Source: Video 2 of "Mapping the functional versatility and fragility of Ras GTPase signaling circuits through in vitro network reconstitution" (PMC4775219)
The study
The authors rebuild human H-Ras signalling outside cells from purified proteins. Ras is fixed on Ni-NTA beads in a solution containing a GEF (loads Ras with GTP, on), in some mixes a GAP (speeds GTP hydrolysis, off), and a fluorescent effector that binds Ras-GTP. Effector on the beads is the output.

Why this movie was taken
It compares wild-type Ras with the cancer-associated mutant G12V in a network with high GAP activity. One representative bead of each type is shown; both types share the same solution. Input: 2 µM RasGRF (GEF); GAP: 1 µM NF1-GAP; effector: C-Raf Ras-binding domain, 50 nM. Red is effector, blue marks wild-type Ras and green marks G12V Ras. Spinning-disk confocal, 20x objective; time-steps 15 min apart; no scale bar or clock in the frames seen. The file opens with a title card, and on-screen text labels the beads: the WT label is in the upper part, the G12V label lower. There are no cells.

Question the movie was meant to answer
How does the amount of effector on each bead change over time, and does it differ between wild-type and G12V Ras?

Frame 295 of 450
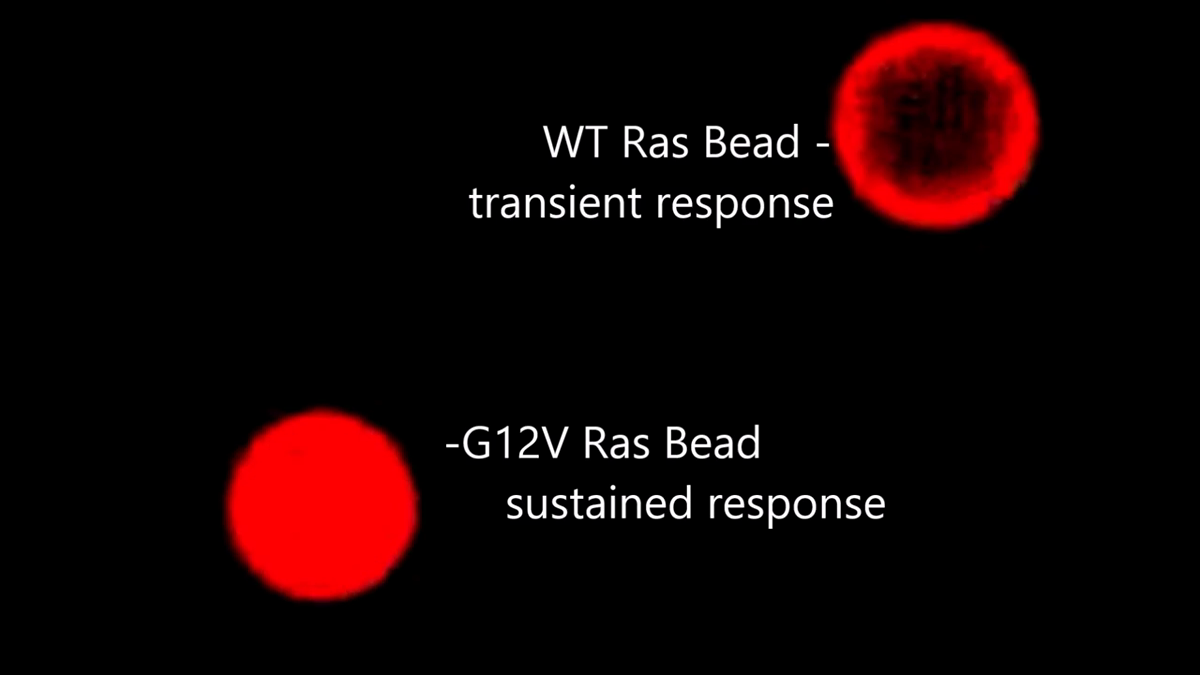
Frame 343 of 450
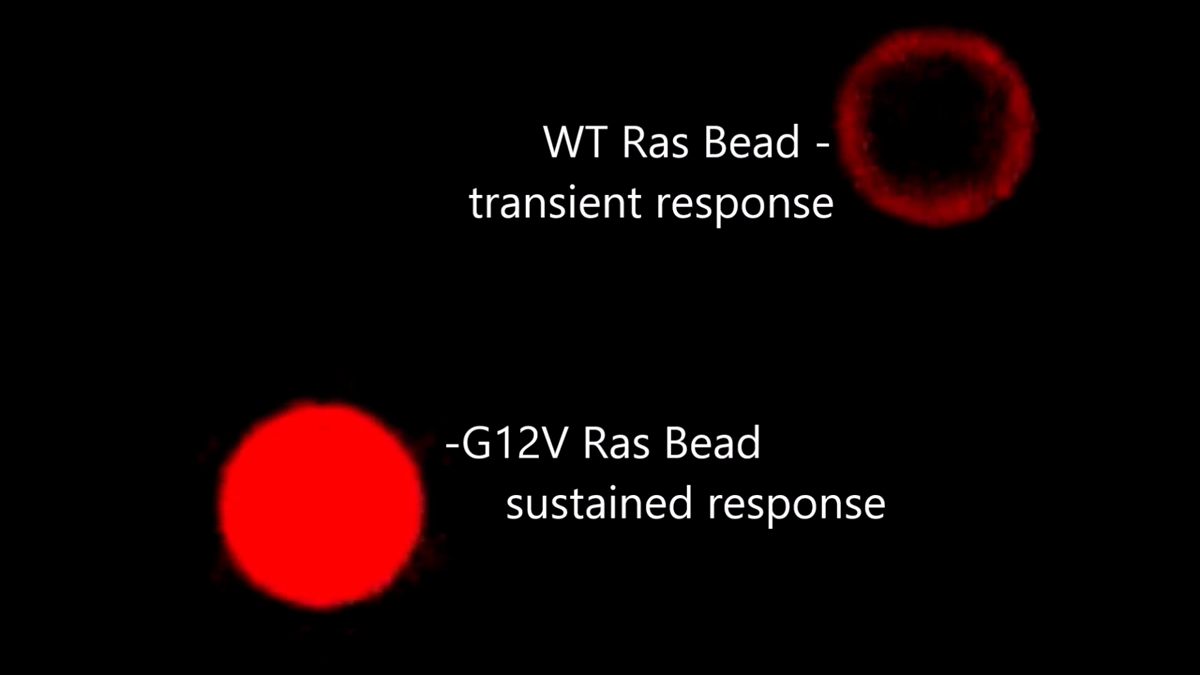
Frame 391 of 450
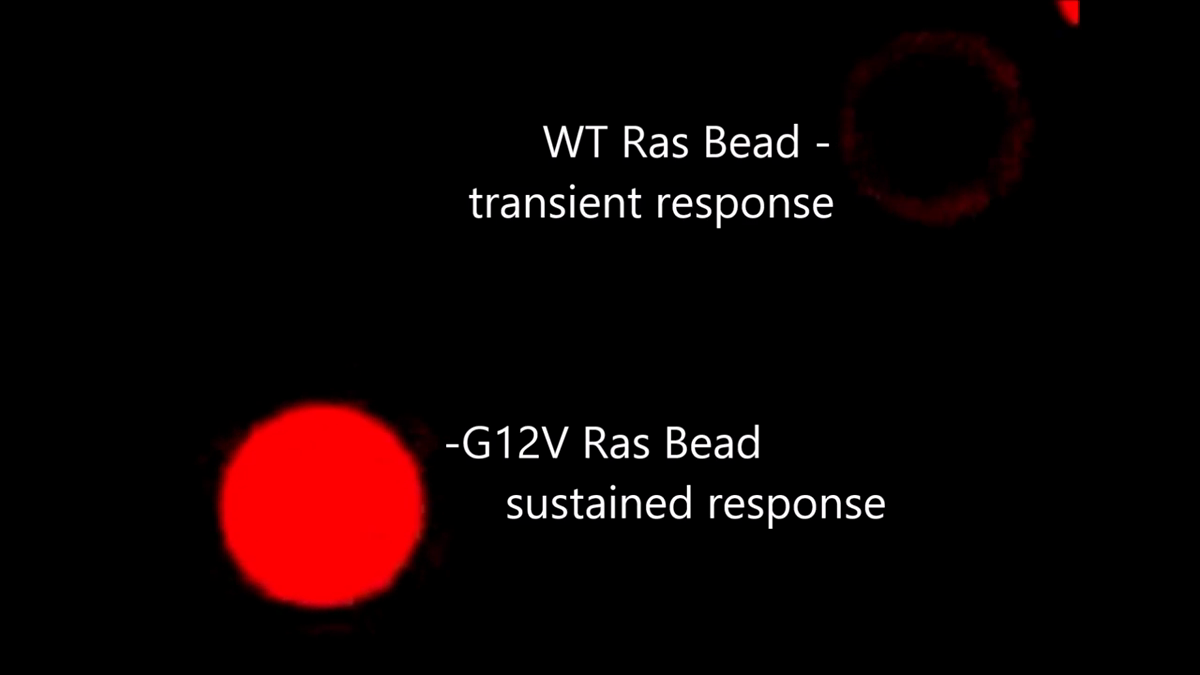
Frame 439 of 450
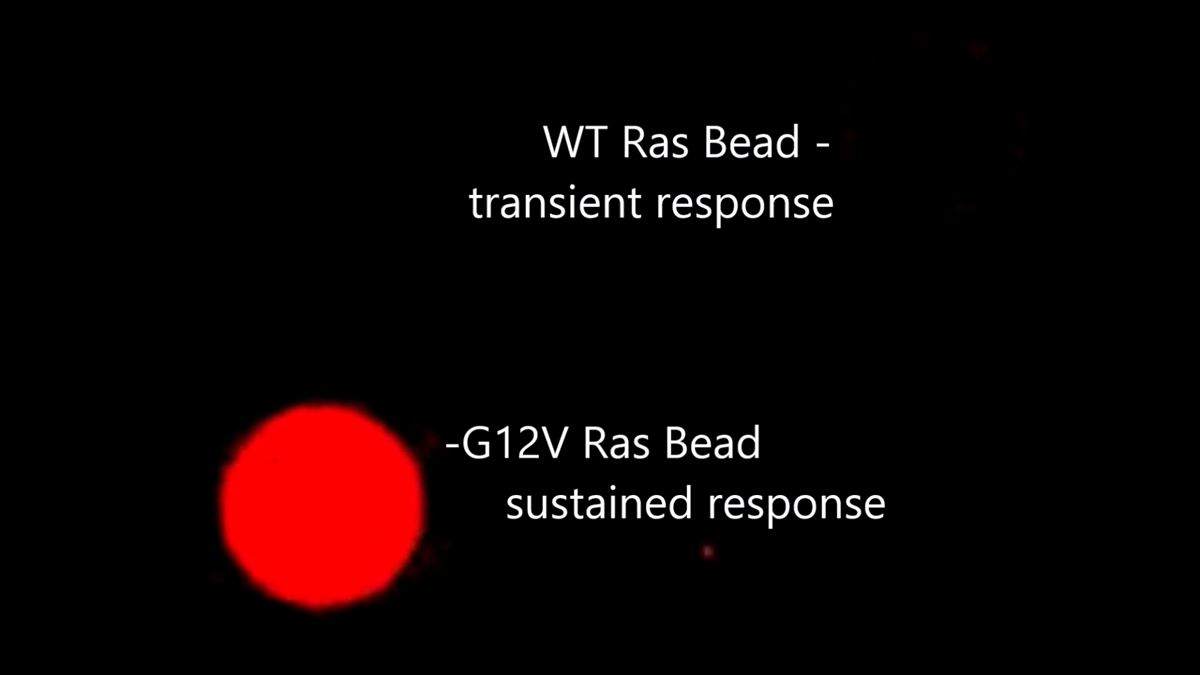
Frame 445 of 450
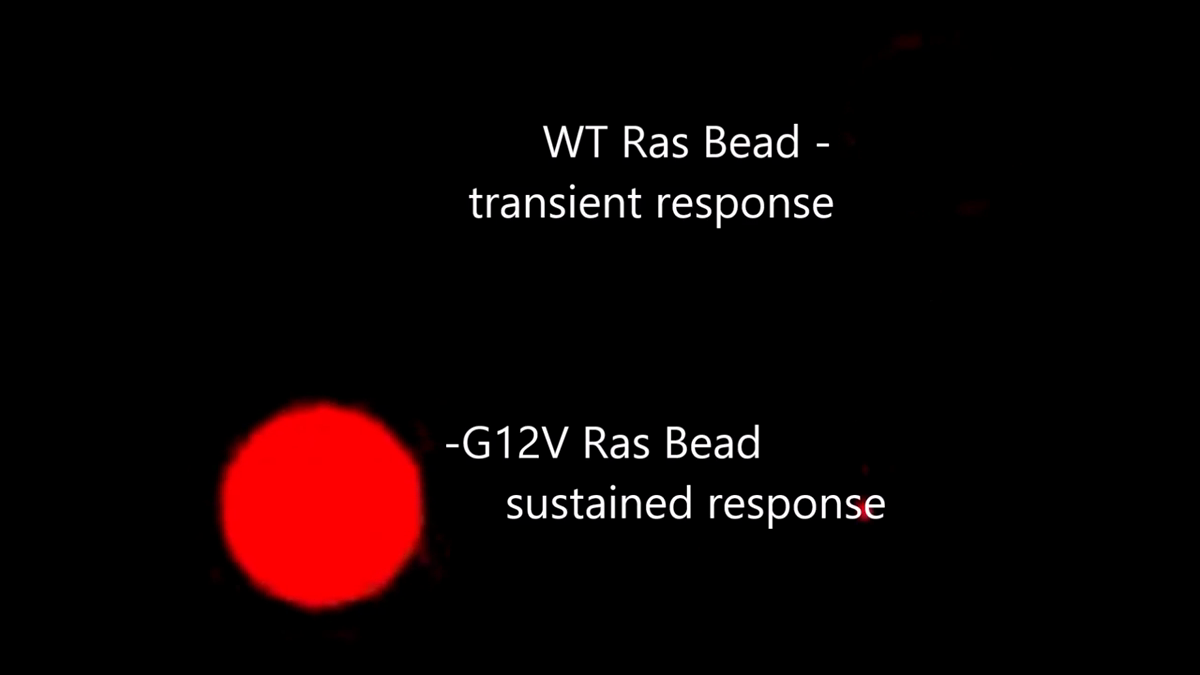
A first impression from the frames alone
Wild-type output falls almost to nothing, with a roughly constant fractional loss, instead of settling at a plateau. Seen: wild-type effector peaks near frame 301, then fades through a thin rim to scattered traces by 439-445. My earlier estimates were about half at 325, a quarter at 343, a twentieth at 391 and under a hundredth by 439. If each image is one 15-minute step, these points imply a roughly constant halving time of about an hour. Established: constant GEF and GAP rates with constant nucleotide would give a plateau. Inference: if GTP consumption is proportional to wild-type Ras-GTP, and Ras-GTP is proportional to the remaining GTP fraction, the system would shut itself off near-exponentially. The decay would then be a timer set by the nucleotide pool, not by Ras itself. Caveats: the rim may be clipped at the peak, and the black cut-off exaggerates the late loss.

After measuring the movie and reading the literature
Wild-type Ras fade already published; zero end doubtful
The one normal Ras bead shown does fade after an early peak, but the final drop to nothing is probably deepened by the movie's black cut-off, because the authors' averaged curve slows to a low tail, and the mutant in the same solution keeps its signal in that plot, which speaks against GTP simply running out.

A Ras switch with both activator (GEF) and inactivator (GAP) should settle where the two balance. The first reader saw the wild-type bead fade to nothing at a seemingly constant fractional rate and proposed that the reaction was using up its GTP.

What could not be tested comes first: there are no raw images, display limits or nucleotide measurements, and the movie shows one wild-type bead.

On that bead (1 of 1) the fade is in the pixels. Intensity is half its peak by frame 325, 28% at 343, 5% at 391 and 0.2% at 439. A plain exponential describes most of the fall, which favours the first reader. On a log scale it does not hold: halving takes about an hour until frame 385, slowing meanwhile, then about half an hour. Late on, about four-fifths of rim pixels are black.

The authors plot this experiment in Fig. 3C. Read by eye, their average slows from halving in 47 minutes to 110-145 minutes and holds about 6% when the movie shows 0.2-0.3%. Taking 7-8% of maximum away from their curve brings it close to the movie, but no closer than the plain exponential, and it misses part of the drop after frame 391. A display cut-off is thus likely, not proven. This bead may also have fallen further than the average. The plotted curve itself drifts to about 2-3% at 600 minutes, lower than the text's 'less than 20%' suggests. Three of four panels at these enzyme doses keep a tail of roughly 20-40%.

The fuel timer is poorly supported. The mutant shares the solution, so with GEF present it should reload with GDP if GTP ran out, losing most of its signal by 435 minutes. In the plot it stays near its maximum. The movie cannot confirm this, because the mutant is saturated and its outside halo even declines late. GTP is millimolar, against micromolar expected use; only an extreme assumption reaches millimolar. Beads of different density in one solution decay differently, though without GAP.

The authors' explanation for the overshoot, a Ras state that resists GEF after hydrolysis, is a model whose identity they leave open. Its cause is untested here. The GAP-free movie shows no comparable loss in either bead, but cannot test repeatability.

Conclusion: a published transient, a late loss probably deepened by display, and a disfavoured fuel-timer explanation.

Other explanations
1) Shared GTP-pool timer (about 4%). For: the plain exponential fit, rms 2.3. Against: G12V shares the solution and 2 uM GEF and starts GDP-loaded; with a pool halving hourly and exchange at 0.006/min or faster it would keep 31% or less of peak by 435 min, while eye-read Fig. 3C shows it near its maximum at 600 min. This assumes GEF acts on G12V in both directions, and it rests on the plot, because G12V is clipped in the movie. Also 5 mM GTP in the initiation mix, about 1.7 mM after 10-into-20 uL mixing if not otherwise adjusted, against about 2 uM used in 10 h with the model's 10 nM Ras and GEF-limited release; an extreme case of 42 nM Ras all cycling at kcat would use about 2.1 mM, so the budget alone is not proof. Beads of different density in one solution decay differently (Fig. 4D, no GAP). 2) Bead-to-bead difference (about 15%): the movie shows one bead, the plot an average of typically 15-80 beads, and lower Ras density gives stronger decline. This bead may truly fall further than the average; not excluded. 3) Slow loss of exchange-competent WT Ras (about 8%): compatible with the falling Fig. 3C tail, less with the higher tails elsewhere. 4) Effector captured by mutant beads (about 5% as main cause): G12C and Q61L beads hold more effector, yet their WT partners keep a higher tail, and WT also declines in Fig. 4B, where no mutant is shown. 5) Bleaching, shedding or focus (about 5%): Video 1 beads fall at most about 9%; stated Ni attachment half-life >24 h; rim radius unchanged. The abrupt change at frame 391 has no confirmed cause.

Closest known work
Nearest: PMC4775219 (opened), the source itself: reports and plots the transient and low WT end level, and explains it by a post-hydrolysis refractory state with unlimited nucleotide. PMC4746934 (opened, passages): Ras-GTP falls in cells despite continued exchange, through raised GAP activity; same fall under ongoing exchange, but with cellular feedback absent here. PMC12048676 (opened, methods passages only): reconstituted Rho GTPase cycling with 1 mM GTP; no pool timer in the passages returned. PMC7279886 (not opened): Rab5 reconstitution, a different question. Title/abstract searches found no Ras GTP-pool timer; a limited search. Left as new: only that the movie's late end is lower than the authors' plotted average, and that their text and plot describe the end level differently.

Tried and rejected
Fig. 3C without a black level was a weak comparison (rms 8.6-12); the fair rival, a plain exponential, fits equally well (2.3), so my earlier claim that the black-level model wins on fit is withdrawn. Double exponential collapsed to one rate. Free-offset fits disagree by range: negative over the whole decay (-4 disk, -13 rim), positive at 105-285 min (11-13), so the offset is not well determined. Reading-error simulation leaves the black level at 5.5-10.3%. First disk masks were mis-centred and replaced. G12V edge and halo as an unclipped proxy: edge within about 1 px late, but halo falls from about 240 to 140, a late decline that goes against a perfectly flat G12V; it is too indirect to quantify. Focus shift at 391: not seen in rim radius. Computed digitising of Fig. 3C was not possible.

